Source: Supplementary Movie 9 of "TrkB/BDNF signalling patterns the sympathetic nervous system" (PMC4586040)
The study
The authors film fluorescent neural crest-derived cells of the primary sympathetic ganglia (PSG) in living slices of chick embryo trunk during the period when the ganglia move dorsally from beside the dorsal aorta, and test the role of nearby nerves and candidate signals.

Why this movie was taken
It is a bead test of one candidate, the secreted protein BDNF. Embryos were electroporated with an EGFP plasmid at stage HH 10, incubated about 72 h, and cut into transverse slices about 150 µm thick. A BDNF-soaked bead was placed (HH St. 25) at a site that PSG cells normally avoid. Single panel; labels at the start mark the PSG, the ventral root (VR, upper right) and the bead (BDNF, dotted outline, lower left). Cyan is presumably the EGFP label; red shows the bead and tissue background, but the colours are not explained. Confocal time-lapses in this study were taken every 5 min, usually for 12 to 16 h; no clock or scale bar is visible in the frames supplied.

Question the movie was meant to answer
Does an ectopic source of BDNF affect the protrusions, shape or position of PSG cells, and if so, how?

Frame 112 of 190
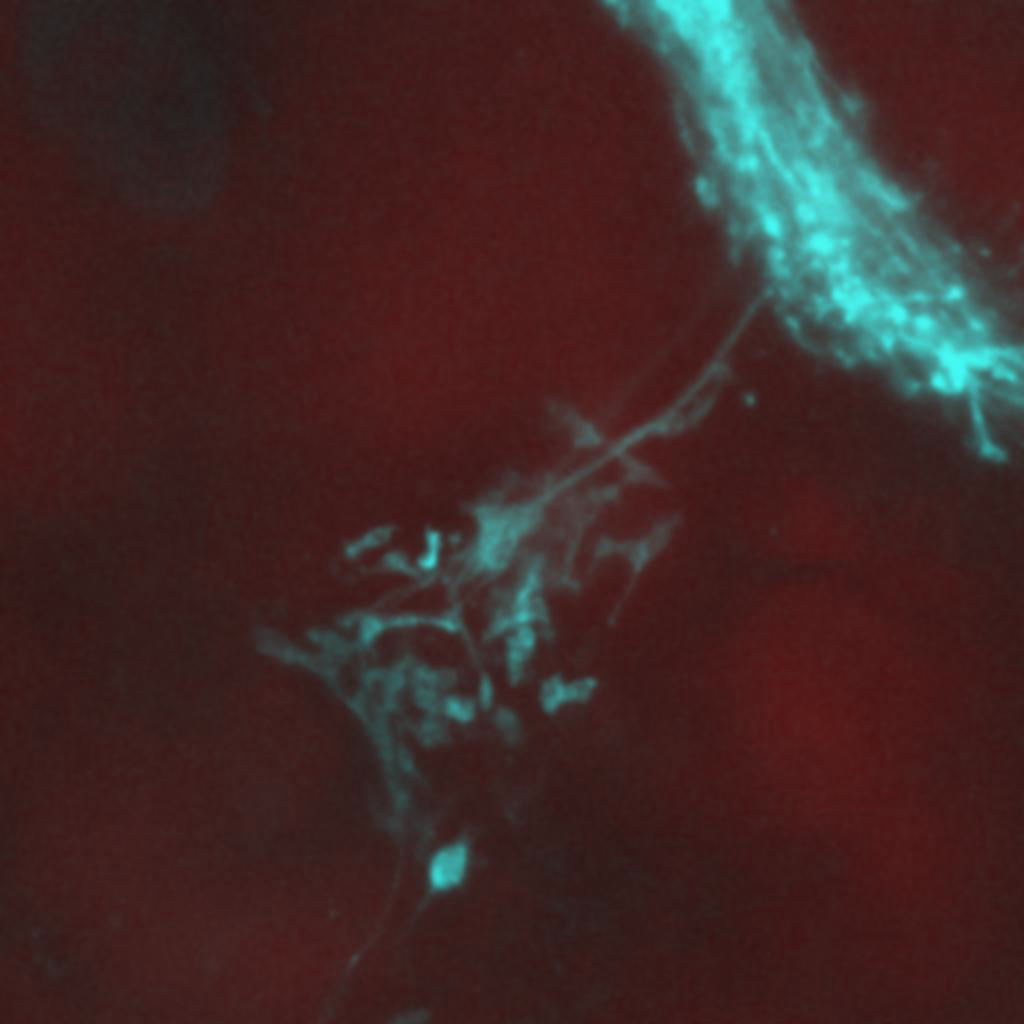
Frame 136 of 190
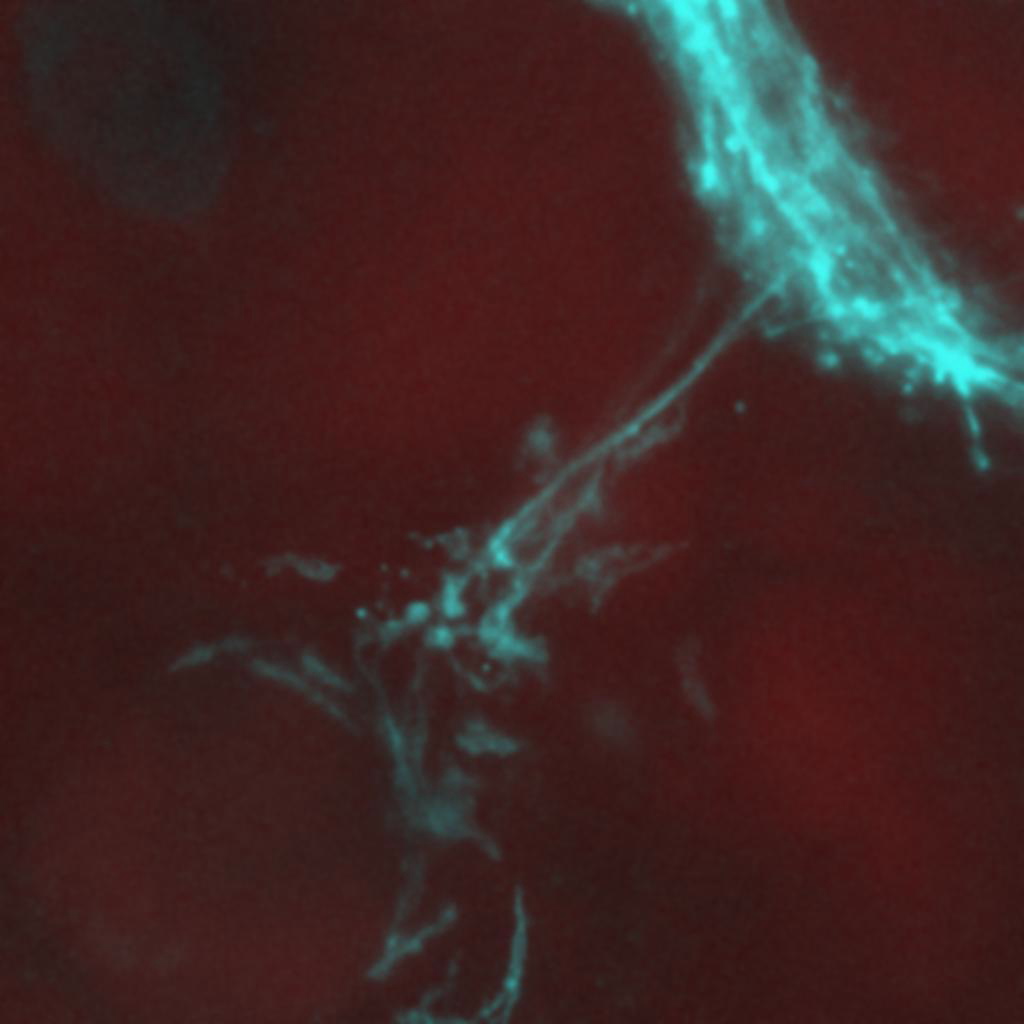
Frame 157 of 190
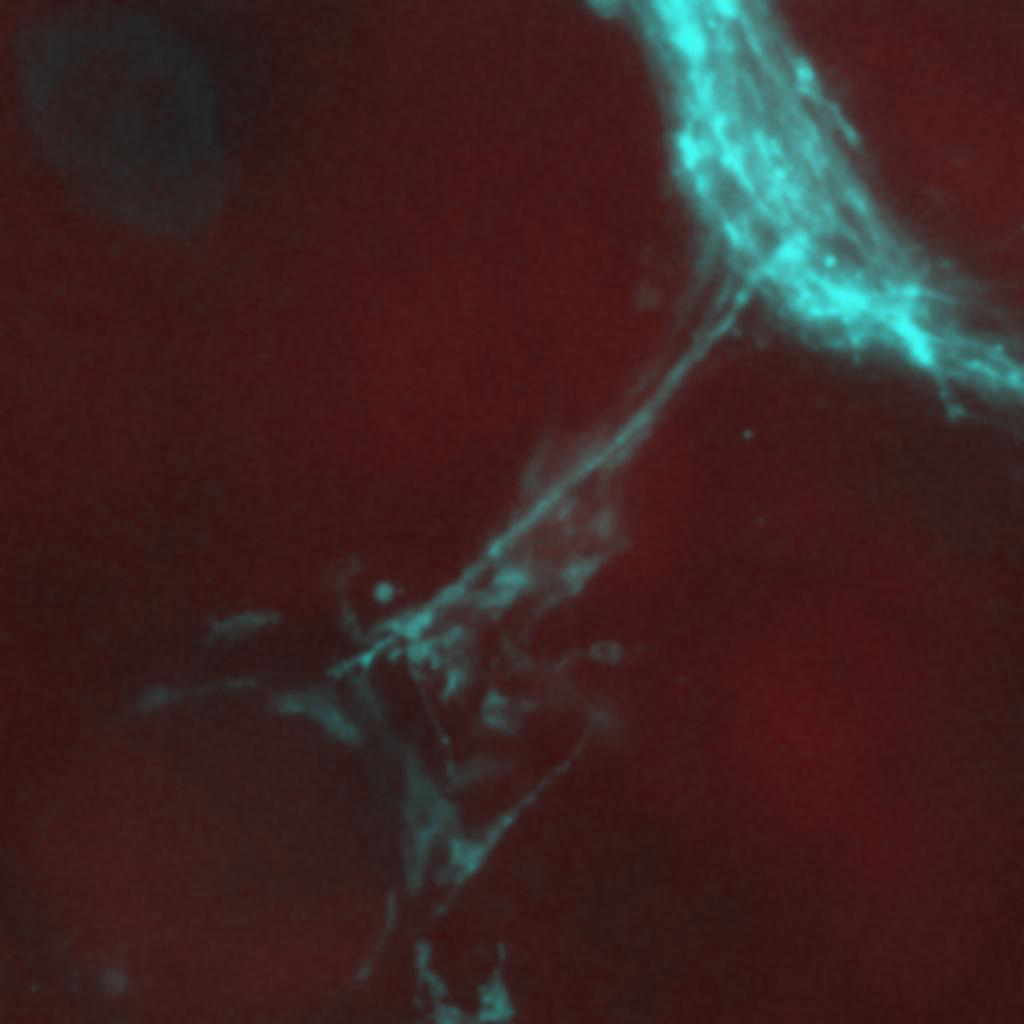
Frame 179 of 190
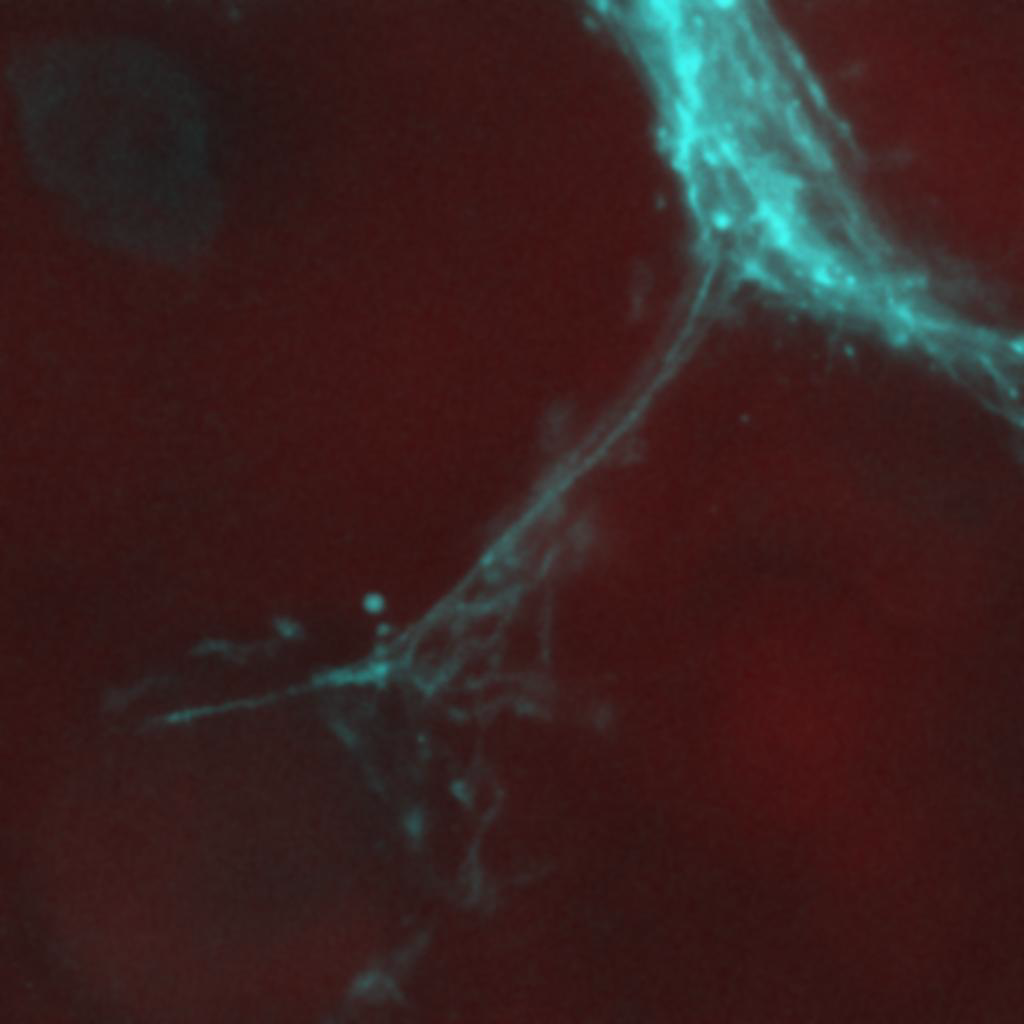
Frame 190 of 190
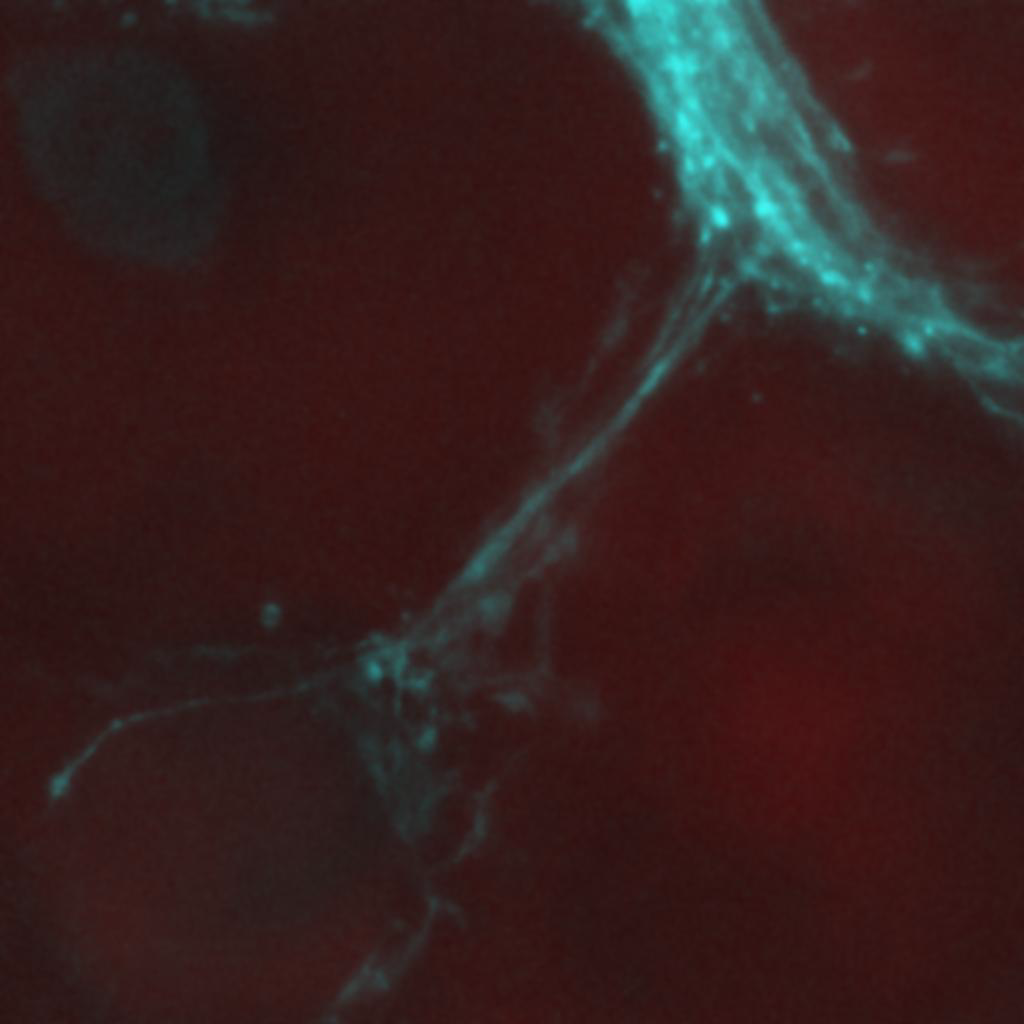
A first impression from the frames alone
A process from the ramus strand overshoots the ganglion and curls around the bead. Seen: the straight shaft from the ventral root runs through the PSG core, projects from its bead-side edge by frame 157, lengthens quickly between frames 173 and 184, and bends ventrally around the bead, ending in a swelling at frame 190. Established: BDNF can promote axon growth and guidance. Inference: the bead may recruit preganglionic axons past their normal target, so an effect on nerves could contribute to the PSG response or come alongside it. An elongated crest cell at the end of the strand is not excluded, and growth along the bead surface would give a similar curve.

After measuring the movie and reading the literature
Nerve-like process grows around the BDNF bead
In the one BDNF-bead movie supplied, a thin process with a swollen tip grows late from the bead-side end of the nerve strand and bends around the bead; the paper's figure marks the same process as a ganglion-cell response, and the single-colour label cannot show whether it is a spinal-cord axon or a ganglion-cell extension.

The two tests that would decide this, lineage and BDNF dependence, cannot be run on these files: everything labelled is one colour, and this is the only bead movie (1 process, 1 movie).

What is seen: near the end a slender process grows out of the ganglion and bends round the bead. From about frame 130 the bead-side end of the straight strand from the ventral root moves towards the bead. At about frame 170 a bright swelling leaves this end and follows the bead's dorsal rim at about 16 px per frame, to some 350 px beyond the node at frame 190. By my scale estimate that is about 130 µm at 70-75 µm/h. The tip is small and splayed, like a growth cone. The bead moves 3 px at most. The dim proximal stretch stays above empty-tissue paths in 7 of 7 frames, narrowly in the last ones; an earlier fixed-path measure had fallen to background. So it joins the node in projection, but the node holds both strand and ganglion cells.

What it is stays open. In favour of a spinal axon: it continues the line of the strand, the authors treat such strands as preganglionic axons, and ventral neural tube has about half the ganglion's TrkB mRNA. In the one normal axon movie no strand is seen leaving the far side. Against it: the paper finds TrkB protein in the ganglion and not in the root, and root TrkB mRNA is very low. Ganglion cells also make long, thin, fast protrusions, so speed does not separate the two. Elongated cells lay along the same rim from frame 136, so the process may follow them or the bead surface, and it did not start the ganglion response here. I favour a ganglion neurite slightly, 50 to 40.

The process is already in print. Fig 3o' is the end of this movie and an arrowhead marks this tip as part of the sympathetic response. The text ties the arrowheads to cell-body translocation; at this one the movie shows a thin process with a small swelling and no obvious soma, a modest mismatch. The PBS still (3n') has no such process, but its cells do not touch the bead, so it does not test contact guidance. Fig 5 and Supplementary Fig 1 add no bead data.

Nearest papers opened besides the source: axon growth into BDNF-expressing grafts in Xenopus (PMC1899173) and preganglionic misrouting without NRP2 (PMC6240312). What is left as new is only a question: whether a BDNF source draws preganglionic axons past their ganglion. Repeating the bead test with the two-colour label of Fig 2k would answer it.

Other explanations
(1) PSG neurite, the paper's reading (about 50%). For: TrkB-positive PSG; no comparable response in the paper's PBS and TrkB-block stills; a PSG protrusion in S5 extends about 108 px in 9 frames by eye. Against: it emerges in line with the strand. Rate does not discriminate, since the S6 strand also advances at a similar order (by eye). (2) Crest or Schwann-lineage cell with trailing process (about 10%). For: elongated cells travel the rim earlier. Against: the swelling is small and its peak falls to about 25-36 at f181-186 before 58 at f190, unlike a steady soma. (3) Contact guidance by the bead or earlier cells, any lineage: not excluded and could give the curve alone; in Fig 3n' no cells touch the PBS bead, so it is no test. (4) Drift or display artefact: rejected. Partial entry from another focal plane is not fully excluded.

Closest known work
Nearest: PMC4586040 (opened, the source): same process, pictured and attributed to PSG cells; what is left is only the untested possibility that it is a preganglionic axon. PMC1899173 (opened at passages): BDNF-expressing transplants in Xenopus cause excess branching and growth of trigeminal axons into them, and it cites neurotrophins in slices promoting sensory outgrowth; same principle, other axons. PMC6240312 (opened at passages): mouse preganglionic axons misroute around the posterior cardinal vein without NRP2 or SEMA3F; same axon class, another cue. PMC11329663 (opened at passages): motor nerves direct mouse sympathetic chain development; keyword search gave nothing on overshoot, BDNF or TrkB. No paper on a BDNF bead recruiting preganglionic axons appeared in 7 searches, of titles and abstracts in open papers only.

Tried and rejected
Forward and connected-component tip trackers broke at the dim proximal part or caught neighbours. A threshold tracker locked onto the earlier dim cell near 756 px before f181, so the swelling was tracked instead. First continuity measure on a fixed path fell to background (0.2-5.1); second had a null contaminated by the process itself in later frames; third, with null paths boxed away from it, supports continuity. Extension rate as a lineage test: not discriminating. Bead drift: rejected.

